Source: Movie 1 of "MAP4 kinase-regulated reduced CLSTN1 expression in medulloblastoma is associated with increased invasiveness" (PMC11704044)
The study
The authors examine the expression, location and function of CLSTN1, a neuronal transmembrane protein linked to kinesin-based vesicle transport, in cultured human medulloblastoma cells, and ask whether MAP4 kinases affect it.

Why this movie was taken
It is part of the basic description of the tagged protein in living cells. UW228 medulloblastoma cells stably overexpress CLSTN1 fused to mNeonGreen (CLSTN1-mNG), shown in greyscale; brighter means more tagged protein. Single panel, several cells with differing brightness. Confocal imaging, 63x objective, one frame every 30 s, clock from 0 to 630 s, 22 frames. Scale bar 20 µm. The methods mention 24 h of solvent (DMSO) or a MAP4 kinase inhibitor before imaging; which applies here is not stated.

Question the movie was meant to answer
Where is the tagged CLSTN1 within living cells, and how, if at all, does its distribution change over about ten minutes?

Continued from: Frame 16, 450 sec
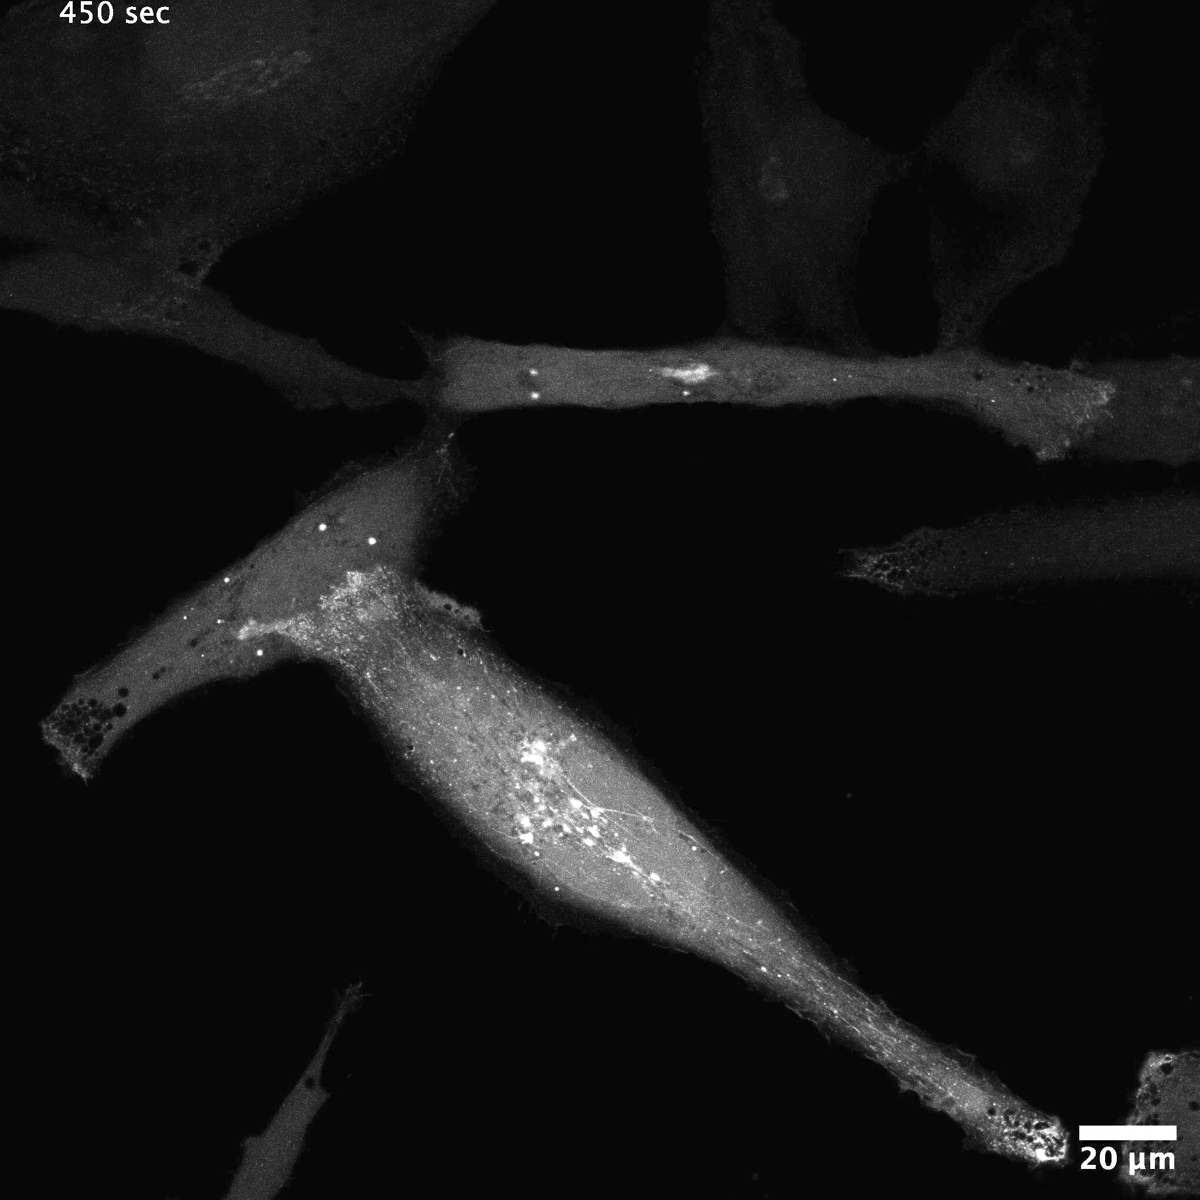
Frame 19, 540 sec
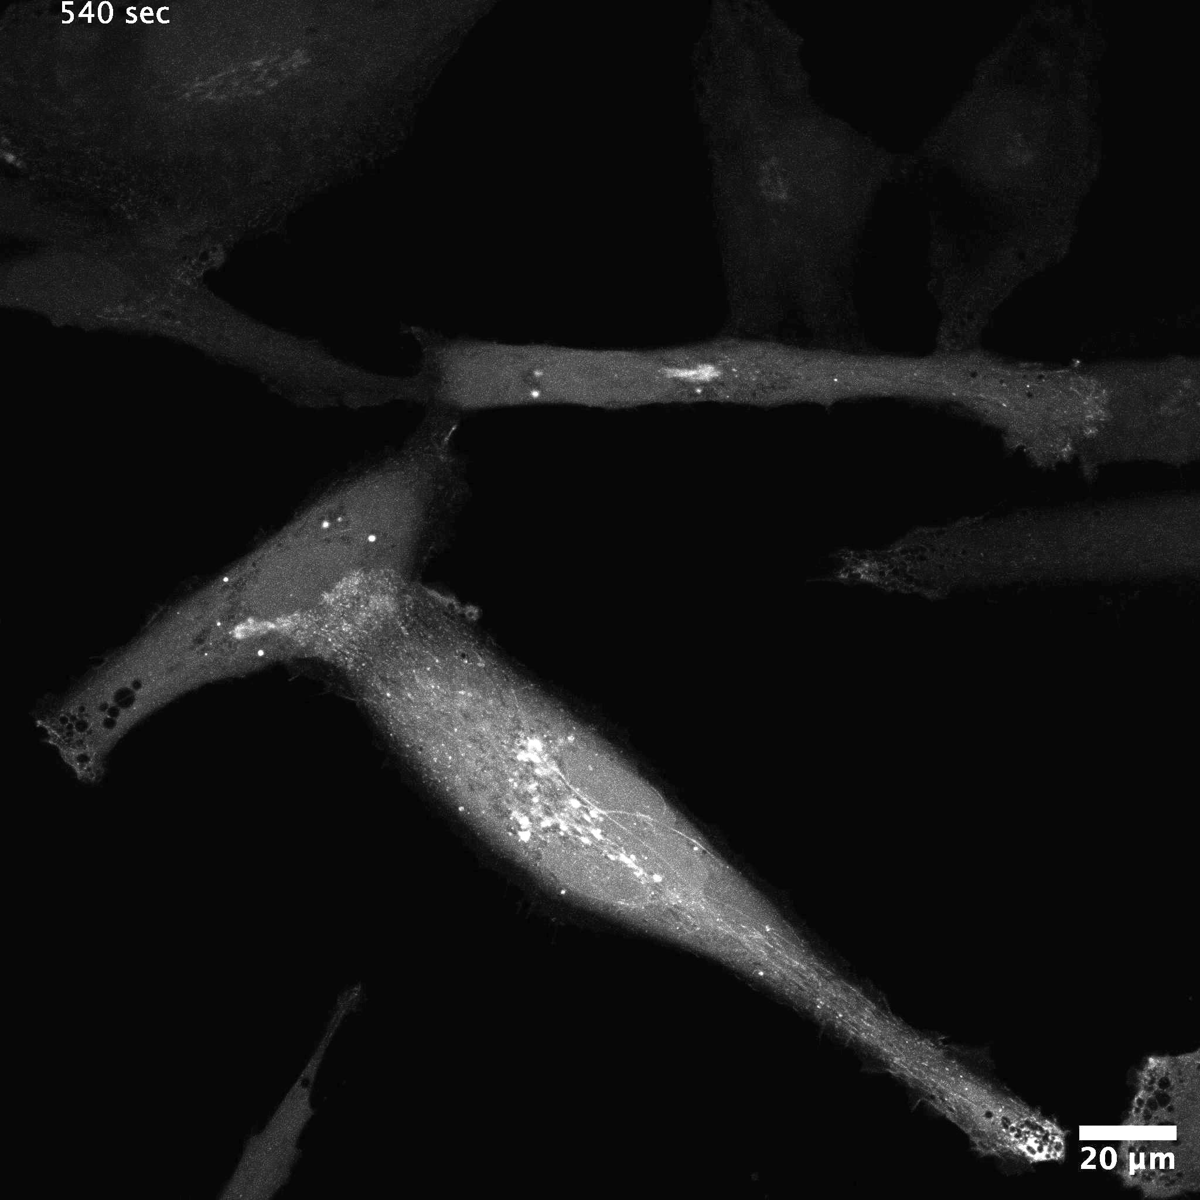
The dimmer neighbour is now probably merging its macropinosome-like vacuoles and moving them inward. Within 30 s one large oval space appears behind the crowded small ones, then rounds up over the next minute to about 4 µm across while the honeycomb thins, leaving a few big vacuoles deeper in the cell and small ones at the tip. An oval space relaxing into a sphere is typical of recent fusion, so fusion now looks stronger than equal remodelling, though the merging itself is not resolved.

In the brightest cell, the long CLSTN1-mNG tubule persists and becomes nearly continuous for about 40 µm, from the upper cluster across the probable nucleus toward the narrow process. Unlike the earlier tubules, which left the clusters within a minute or two, this one stays attached for at least 90 s, probably held along microtubules. Finer threads line up at the process entrance, but their direction is unproven.

Protein at the broad end spreads into an even granular patch and the flank fold thins again, while the central clusters remain in place.

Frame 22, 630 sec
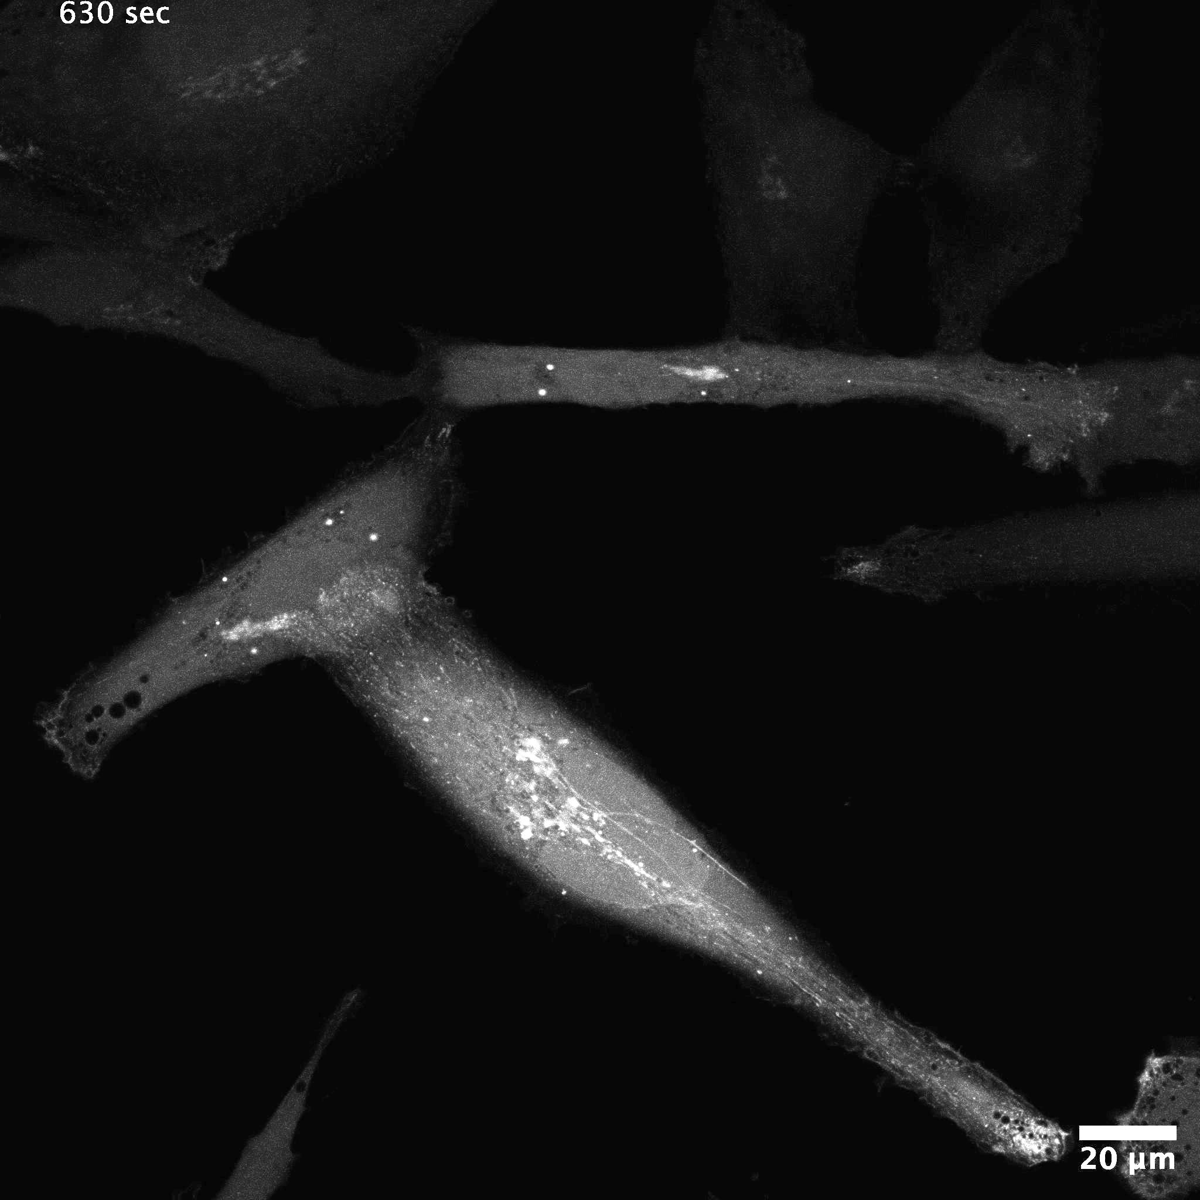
The dimmer neighbour clears most of the small macropinosome-like vacuoles from its tip, keeping a short row of larger round ones deeper inside, and the tip thins to a bright rim within about 60 s. Fusion continues in that row: two touching vacuoles of 2-2.5 µm give way within 30 s to one of about 3.5 µm. The largest vacuole instead shrinks from about 4.3 to 3.7 µm, so loss of fluid probably acts too; in macrophages, macropinosomes shrink as ions and water leave (PMC9630563). Loss from the focal plane could contribute to both. The bright cell's narrow tip likewise becomes denser, with fewer and smaller spaces, while its flank fold retracts.

The CLSTN1-mNG tubule, still linked to the clusters, now reaches about 7 µm further along the probable nuclear edge toward the process, under 0.1 µm/s and far slower than the two tubules that left. The lower clusters line up more continuously toward the same entrance. Microtubule-guided extension fits, although a thread coming into focus could look similar.

The neighbour's compact patch separates again from most of the granular broad end, favouring overlap over transfer between cells. Over ten minutes, then, the central pools persist while tubules and end membranes are repeatedly remodelled, without a net redistribution that can be told apart from focal drift.

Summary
CLSTN1-mNG occupies a secretory and endosomal network in which lasting central pools send out tubules toward one cell end, while membrane at the ends is remodelled locally. In the brightest cell, central clusters (probably Golgi with endosomes or lysosomes) persist from 0 to 630 s. Three times, a long tubule forms along the same curved track from these clusters toward the narrow process. The first two (0–90 s and 120–300 s) lose their cluster link and move outward at roughly 0.3–1 µm/s; the second leaves a short rod that stalls at the process entrance. The third, from about 330 s, stays attached, creeps forward at about 0.1 µm/s or less and spans nearly 50 µm by 630 s. Microtubule motors probably drive this.

Flank folds spread and thin, as in ruffling, and macropinosome-like vacuoles accumulate at several tips, most clearly at 360–450 s. In the dimmer neighbour they probably fuse, move inward and partly shrink, leaving a few large ones. A dim cell below draws its blunt end into a slender process.

Late in the movie the broad end dims by about 20% while an unrelated dim cell brightens by about 30% and its central clusters sharpen. That suggests focal drift, so some late tubule growth and vacuole loss may be optical.

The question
The movie answers partly. Tagged CLSTN1 lies in central clusters, puncta, tubules, ruffle-like folds and the cell ends, with diffuse signal besides; 0 and 360 s show this best. Over ten minutes the central pools stay, tubules travel outward (0–90 and 180–300 s) and end membranes change (180, 450 and 630 s), without clear net transfer between centre and tips. Probable focal drift limits that conclusion.

Without markers, the compartments remain unidentified. With 30 s intervals and one plane, speeds are approximate, fission is not resolved and the direction of small puncta is unknown. Kinesin dependence is untested, overexpression may exaggerate the pools, and the unstated treatment leaves any MAP4 kinase effect unanswered.

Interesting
First, several cell tips gather macropinosome-like vacuoles within CLSTN1-rich membrane (360–450 s), so these tips may be sites of fluid uptake and receptor recycling. Other cells filmed in the study show similar folds and vacuoles. I am moderately sure of uptake, less sure that CLSTN1 contributes. Fluorescent dextran, EIPA and CLSTN1 knockdown would test this.

Second, the brightest cell's smooth, probable nuclear regions carry diffuse signal as bright as the cytoplasm or slightly brighter, unexpected for a membrane protein. Calsyntenins (alcadeins) are cleaved by gamma-secretase, releasing an intracellular fragment (PMC3637299); if the tag is cytoplasmic, that fragment could enter the nucleus. Free mNeonGreen or out-of-focus signal could explain it too, so confidence is low. A DNA dye, z-stacks, blots and a gamma-secretase inhibitor would help.

Third, successive tubules reuse one track, and two of them leave the clusters while the third does not. A stable microtubule bundle beside the nucleus could serve as a preferred route, with release depending on a fission step that sometimes fails. I am fairly confident of the shared track, less of the cause. Faster imaging with a microtubule dye, and KLC1-binding mutants of CLSTN1, would test this.

Fourth, two smooth ovals flank the central clusters at 630 s, suggesting a binucleate cell or lobed nucleus with Golgi between. A failed division could produce this. My confidence is low to moderate; DNA, lamin and Golgi staining in three dimensions would decide.

